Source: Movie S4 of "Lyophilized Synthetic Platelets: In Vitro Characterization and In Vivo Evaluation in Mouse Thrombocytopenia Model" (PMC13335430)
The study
The authors make liposome nanoparticles (about 150 nm) carrying three peptides that bind von Willebrand factor (VWF), collagen and activated platelets. They freeze-dry them (Lyo-SP), reconstitute them in water, and test them against the fresh, never-dried version (SP).

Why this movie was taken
It is part of a cell-free test of the VWF- and collagen-binding peptides under flow. Reconstituted Lyo-SP (40 µg/ml, Cy5 label, red) and soluble VWF (5 µg/ml, Alexa Fluor 488 label, shown in cyan) in PBS are flowed through a BioFlux microfluidic channel coated with equine type I collagen and blocked with BSA. The collagen is not stained. There are no cells or platelets. Wall shear is 60 dyn/cm², run for 10 min with real-time fluorescence imaging. Single panel; a companion movie shows SP. Frame interval and flow direction are not stated. Scale bar 100 µm. The text lists the SP and Lyo-SP movies in that order, so this one is taken to be Lyo-SP.

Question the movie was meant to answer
How do the red particle signal and the cyan VWF signal on the channel surface behave over time under flow, and where do they appear relative to each other?

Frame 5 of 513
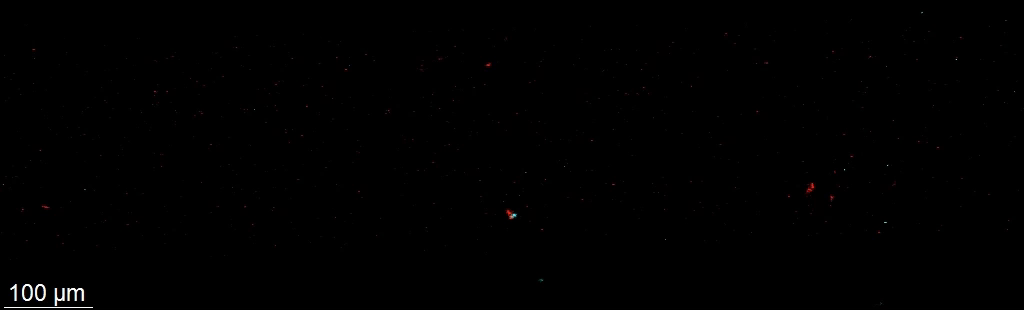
This is a cell-free imitation of the first step of hemostasis, with liposomes standing in for platelets. In a damaged vessel, VWF binds exposed collagen mainly through its A3 domain. Strong shear stretches the multimer and exposes A1, which captures platelets through GPIbα, and collagen receptors then help hold them. Lyo-SP replaces those receptors with VWF- and collagen-binding peptides, while its third peptide, for activated platelets, has no target here. At 60 dyn/cm², roughly 6,000 s⁻¹ if the PBS has water-like viscosity, the test is whether rehydrated particles still anchor against drag, and whether they gather where VWF does.

The collagen surface is still almost bare. Only after strong brightening do scattered Cy5 specks appear along the channel, suggesting that a few Lyo-SP have arrived; one frame cannot separate bound particles from passing ones. The faint, near-neutral specks are too close to background to assign to either label. Single 150 nm liposomes are below optical resolution, so the larger Cy5 patches are probably clusters. In the brightest deposit, Lyo-SP and VWF lie together, partly overlapping, with VWF extending to one side. This fits VWF–particle binding, but shared trapping on a collagen fibre or a preformed aggregate would look the same. VWF shows no extended strands yet.

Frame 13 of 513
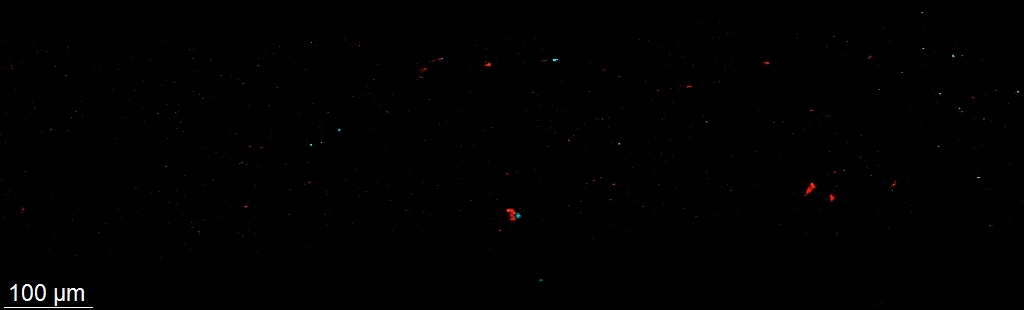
Lyo-SP is now anchoring and building up on the collagen. The mixed Lyo-SP–VWF deposit, the Cy5 pair downchannel or upchannel of it (flow direction is unknown) and a smaller patch near one channel edge all hold position from the earlier frame, so these are bound rather than passing. All have brightened, and the mixed deposit's Cy5 area has grown, which suggests that newly arriving particles add to occupied sites. An elongated Cy5 patch near one end of the field is gone, so that one either detached or was only passing.

New Cy5 patches appear mostly without visible VWF. Direct collagen binding would explain this, but so would VWF below detection. In the mixed deposit VWF has not spread; it stays as a compact spot beside the particles, with less overlap than before. One new VWF spot has faint Cy5 nearby. An older spot in the VWF channel also persists, but it lies more than 20 µm outside the strip where particles pass, so it probably does not report VWF binding under flow. So far the two labels are neighbours at a few sites, not consistent partners.

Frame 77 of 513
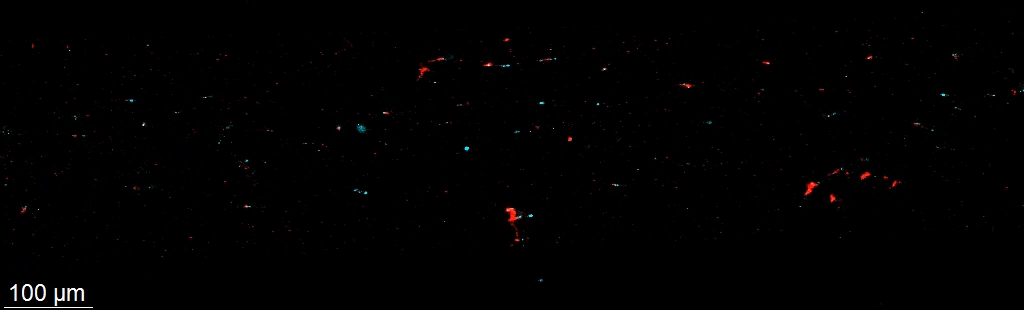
Lyo-SP keeps anchoring, and its deposits now lengthen into branches and arcs. The mixed deposit has grown a thin Cy5 tail, a faint patch near one channel edge has become a bright forked one, and new Cy5 deposits form an arc beside the established pair. The old patches stay put throughout, so particles probably decorate unstained collagen fibres, though particle–particle clustering could contribute.

VWF arrives more abruptly. A roughly 10 µm mass lands without visible Cy5, shifts slightly, then holds while dimming and turning grainy; partial shedding, spreading or bleaching could each explain this. Elsewhere VWF now forms short beaded rows along the channel axis, including beside the mixed deposit, the first hint of shear-aligned multimers or fibre-bound VWF.

At two small sites Lyo-SP was visible first and VWF overlapped it later. That suggests bound particles can capture VWF, although shared collagen sites remain possible, and many deposits still carry one label.

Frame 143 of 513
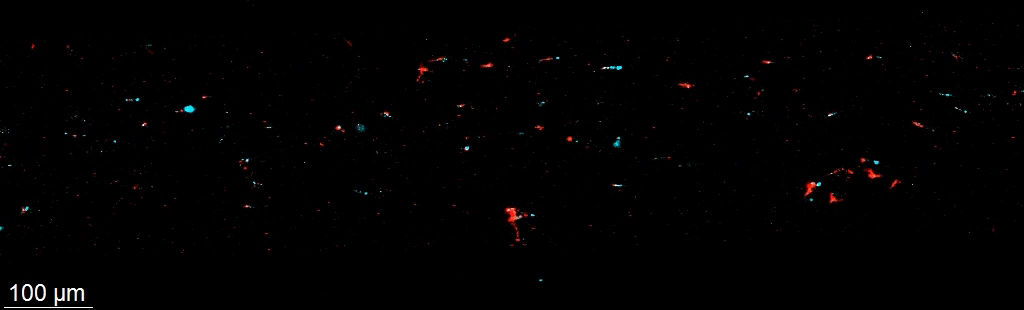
Lyo-SP and VWF are now meeting at more sites, and in both orders. VWF spots settle beside the established Cy5 arc and hold there, while an isolated VWF spot near mid-channel and another beside small Cy5 deposits turn paler as Cy5 signal joins them. Bound VWF can therefore probably capture particles, and bound particles capture VWF, although shared collagen sites still cannot be excluded.

The Lyo-SP deposits keep growing: the mixed deposit's tail thickens and the arc fills in. One arc patch shifts by several micrometres and changes shape, yet stays on the surface, so drag can rearrange a deposit without removing it.

Another roughly 10 µm VWF mass lands abruptly, probably as a preformed aggregate, and stays bright with only tiny Cy5 specks at its side. A large amount of VWF alone thus does not ensure visible particle recruitment. Elsewhere a VWF spot lengthens into a streak along the channel axis, consistent with shear alignment or fibre-guided deposition.

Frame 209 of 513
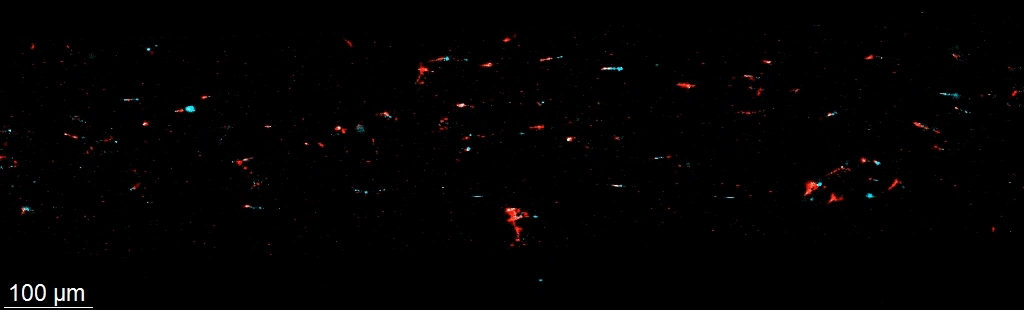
Lyo-SP accumulation now competes visibly with detachment. The arc patch that had shifted earlier grows by about half, to roughly 25 µm long, then disappears between two successive images while its neighbours stay. That suggests its few anchors gave way together, perhaps because the larger deposit caught more drag, rather than eroding particle by particle. A small Cy5 speck that already lay beside it remains, and a short VWF streak then appears next to this speck, so the surface there may still bind.

VWF masses turn over too. One that had just landed mid-channel creeps about 17 µm in some 25 s, mostly along the channel, and then leaves, and a small one inside the arc stays for only about as long. Another lands inside the arc and holds, though it creeps several micrometres in the same axial direction. The shared direction suggests that flow runs that way.

Meanwhile, the surviving Lyo-SP deposits mostly keep growing. One beyond the arc lengthens into an oblique row, consistent with adhesion along a collagen fibre or downstream growth. Where the two labels are offset, VWF lies more often on the side toward which the masses creep, perhaps tethered downstream of bound particles. Many other pairs overlap, so a fixed offset between the two channels is unlikely to explain this alone.

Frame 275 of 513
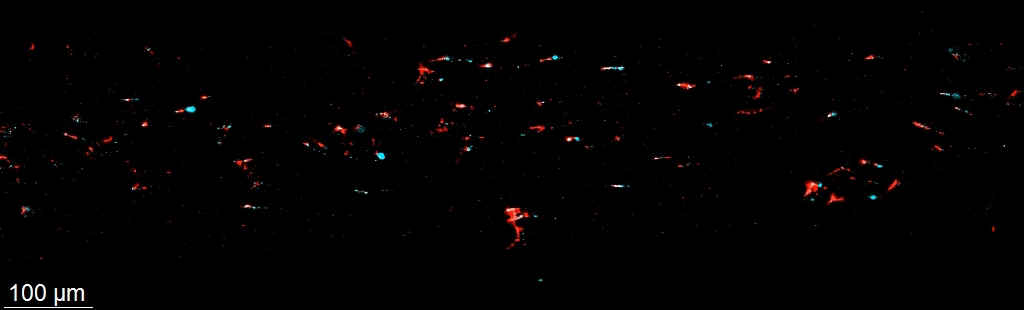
Lyo-SP keeps accumulating at occupied sites and now often collects VWF afterwards. Two Cy5 deposits toward one end of the channel persist while VWF joins them, the smaller turning paler and the elongated one gaining a thin VWF fringe. VWF also settles at the end of an established Cy5 row. The reverse order recurs where a mid-channel VWF streak becomes mostly Cy5, which strengthens the case for mutual capture, though shared collagen sites remain possible.

VWF on its own can hold only briefly. A compact mass lands, stays a few seconds and vanishes just as a mass of similar size and brightness appears about 150 µm along the channel, where it remains beside small Cy5 specks. This could be one aggregate releasing and rebinding or two separate arrivals. If one, flow runs toward the side where VWF more often trails Cy5, which agrees with the creep of other VWF masses. The two short pale streaks present as the interval opens last for a single image, so they were probably passing material rather than bound VWF that was lost.

The mixed deposit gains about a tenth in Cy5 area. Its tail lengthens around a bend at the free end rather than thinning, which fits particles filling a curved fibre better than drag wearing the tail away.

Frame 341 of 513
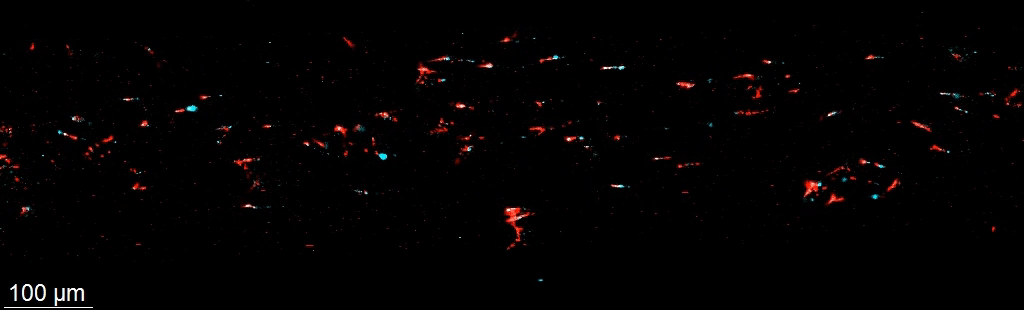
Lyo-SP and VWF are now mostly filling in sites they already hold, with less visible turnover than before. VWF arrives abruptly at one end of an established oblique Cy5 deposit, where that tip was already pale with both labels, and it stays. It lands on the opposite axial side from most offset VWF–Cy5 pairs, so downstream tethering cannot be a general rule. If flow runs the way the VWF masses creep, this VWF was caught at the upstream tip.

The reverse order recurs, as Cy5 joins a small VWF spot near the branched deposit and a mid-channel VWF streak, which both become more mixed. Another VWF spot settles inside the arc and holds without obvious Cy5, so collagen or unseen particles may anchor it.

Two bright VWF masses remain, one creeping only slightly, so some VWF aggregates resist this shear. The mixed deposit still gains about a tenth in Cy5 area, extending along its VWF stripe down the channel axis, while a separate VWF spot just beyond it is lost. Gain therefore still exceeds loss for the particles there.

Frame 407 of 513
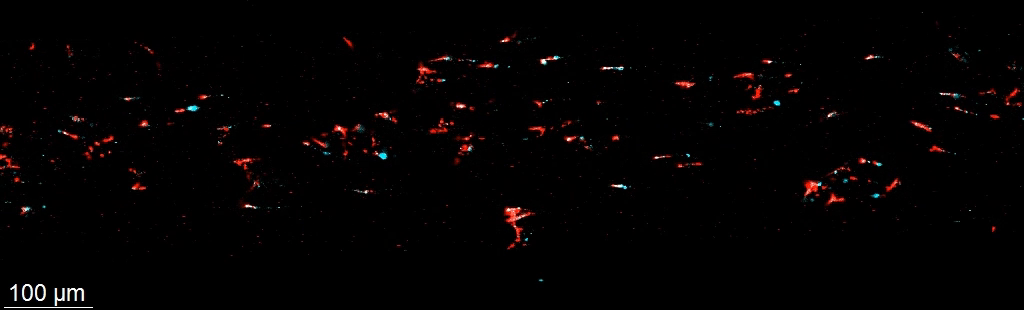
Lyo-SP is still accumulating without slowing. Its covered area rises by about a quarter in this interval, and roughly nine-tenths of the new area lies within about 6 µm of Cy5 already present. The established deposits, including the branched ones and the mixed deposit, keep their positions and lose only a few per cent of their area, so their many anchors probably withstand this shear. Particles still cover only about 2% of the flow strip, yet most join occupied sites, which points to a few favourable collagen sites or to cohesion between particles.

VWF arrives in a brief burst. A roughly 10 µm mass settles just beyond one end of a beaded Cy5 row, while smaller spots settle beside the tip of an elongated Cy5 deposit and beside the mixed deposit's tail; all three then hold. They lie on the usual axial side of the particles, which again favours capture or sheltering downstream, if flow runs the way the VWF masses creep. Their clear separation argues against simple coating of particles by VWF.

The large mid-channel VWF mass gains a dim cap in one step, with a jump in its total signal, so new VWF probably landed on it; the cap has mostly faded about a minute later. Cy5 gathers at the presumed upstream edge of this mass but not over it, so its own binding sites may be largely inaccessible.

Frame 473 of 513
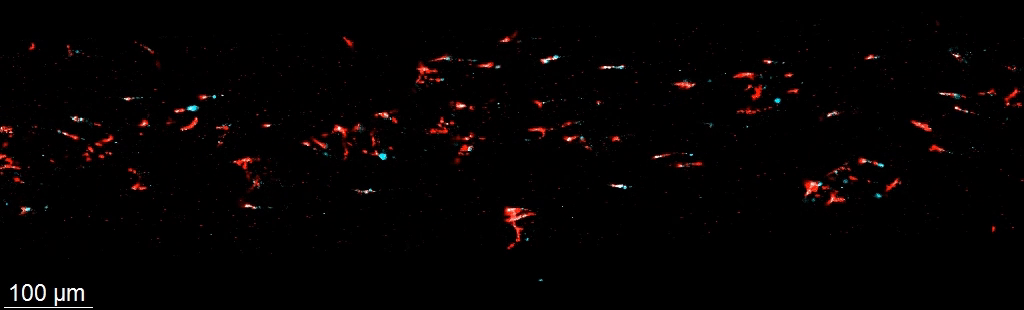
Lyo-SP can still start a new deposit late in the run. Near an established VWF mass, on a patch with no visible deposit before, a small Cy5 spot anchors and then lengthens steadily over about a minute into a curved band about 20 µm long. It extends in both directions from its starting point and lies oblique to the channel axis. That fits particles progressively filling a curved, unstained collagen fibre better than purely downstream growth or the landing of one large aggregate, although particle–particle cohesion may also contribute. Little VWF appears along it, so visible VWF accumulation was not needed, though VWF below detection could still help.

VWF adds a small spot beside an older Cy5 deposit nearby, and the spot holds. Cy5 beside the mid-channel VWF mass also thickens, still at its edge, so particles do collect next to that mass even if they do not cover it.

Total Cy5 area again rises by about a fifth and most other deposits stay anchored. One Cy5 patch of about 10 µm near the far end of the channel is lost in a single step, so sudden detachment continues alongside growth.

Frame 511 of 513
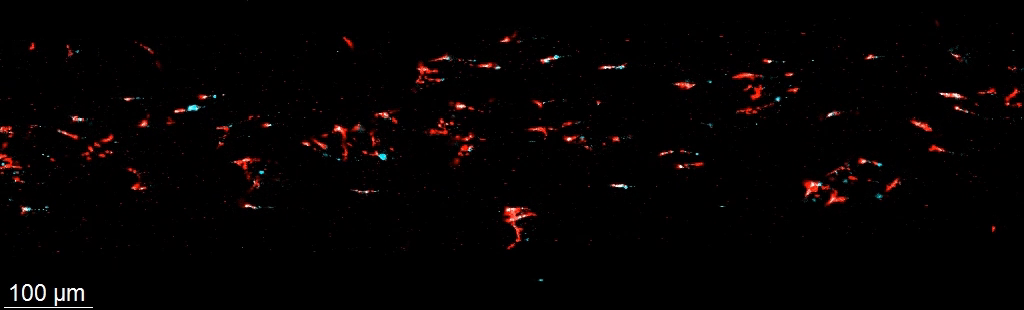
Shear tears away the newest Lyo-SP deposit. The curved band near the VWF mass disappears completely between two successive images, while that mass and the older Cy5 deposits around it hold. Loss as a unit suggests the particles cohered to each other, or sat on a loose collagen strand, more firmly than the whole was anchored, so growth along a curve did not mean secure attachment.

Short Cy5 streaks lie beside the vacated site for one image, probably pieces in transit. By the next image a small Cy5 patch has appeared about 70 µm along the channel and stays. At the same moment an older VWF-bearing row about 860 µm along, near the far end of the field, nearly doubles its Cy5 area in one step, and Cy5 now overlaps its VWF. Both sites lie on the side toward which VWF masses creep, so recapture of fragments downstream is likely, although separate arrivals are possible.

VWF still arrives late: a compact spot lands beside the branched Cy5 deposit, slips a few micrometres and then holds, and VWF collects at the tip of a small Cy5 deposit nearby. The run thus ends with most Lyo-SP retained and VWF beside or partly overlapping it at many sites, not uniformly coating it.

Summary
This is a cell-free mimic of platelet adhesion: flowing Lyo-SP must anchor on collagen, directly or through VWF, against strong drag. Times assume the movie spans the 10 min run evenly.

At first (frame 5) the collagen was nearly bare, with one mixed Lyo-SP–VWF deposit. By about 1.5 min (frame 77) Lyo-SP had built fixed patches, some branched, and VWF formed compact spots, short axial rows and a larger mass. From about 3 to 5.5 min (frames 143–275) deposits grew, VWF and Lyo-SP joined each other's sites in both orders, and some of each detached, including a 25 µm Lyo-SP patch. From then to the end (frame 511) most Lyo-SP deposits stayed anchored and kept growing without a plateau. A new curved deposit grew to about 20 µm by frame 473 and was then torn away whole. Just afterwards Cy5 appeared at two sites farther along the channel, probably recaptured fragments.

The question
The movie answers in part. Lyo-SP signal increases throughout: Cy5-covered area grows nearly eightfold from frame 77 to 511, mostly by enlargement of persistent deposits, with little slowing. VWF area grows almost fivefold over the same time, but in more discrete arrivals, as spots, streaks and masses of about 10 µm, with some turnover. The overlap is one-sided. By the end roughly four-fifths of VWF area coincides with Cy5, far more than chance placement would give, and up from about three-fifths at frame 77. Yet only about a fifth of Cy5 area carries visible VWF. The exact fractions depend on the brightness cut-off.

The movie therefore shows retention under flow and frequent association. It does not show that VWF mediates adhesion: collagen is unstained, and no VWF-free, collagen-free or peptide-free control is included. In the companion SP movie VWF behaves similarly and particle accumulation slows in the second half, whereas here it does not. With one run each and unknown display scaling, that does not show that freeze-drying changed performance.

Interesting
1. Where the labels are offset, VWF lies more often on one axial side of Lyo-SP, the side toward which several VWF masses and a Lyo-SP patch creep (frames 16–30, 116–165). Bound particles may tether or shelter VWF downstream. The bias is clear early (about 2.5 to 1 at frame 209) but weak by the end, and exceptions exist. Confidence is moderate for flow direction and low to moderate for tethering. Reverse the flow and register both channels with multicolour beads.

2. Large VWF masses gather Lyo-SP slowly and mainly at their edges (frames 143–511), although one VWF patch was overlaid by Cy5 in a single step late in the run. Aggregated VWF may hide peptide-binding sites, or local collagen may matter more. The slow recruitment is fairly sure; the cause is a guess. Compare VWF freed of aggregates with preformed aggregates, and particles lacking each peptide.

3. Lyo-SP deposits lengthen into branches and curves, and two large ones were lost whole between successive images (frames 196 and 481). Particles may decorate collagen fibres while cohering to each other, perhaps through shared VWF, so that growth can outrun anchorage. The shapes and losses are clear; the mechanism is uncertain. Image collagen label-free by second-harmonic generation or reflection, omit VWF, and add two differently labelled particle batches in sequence to see where new particles attach.

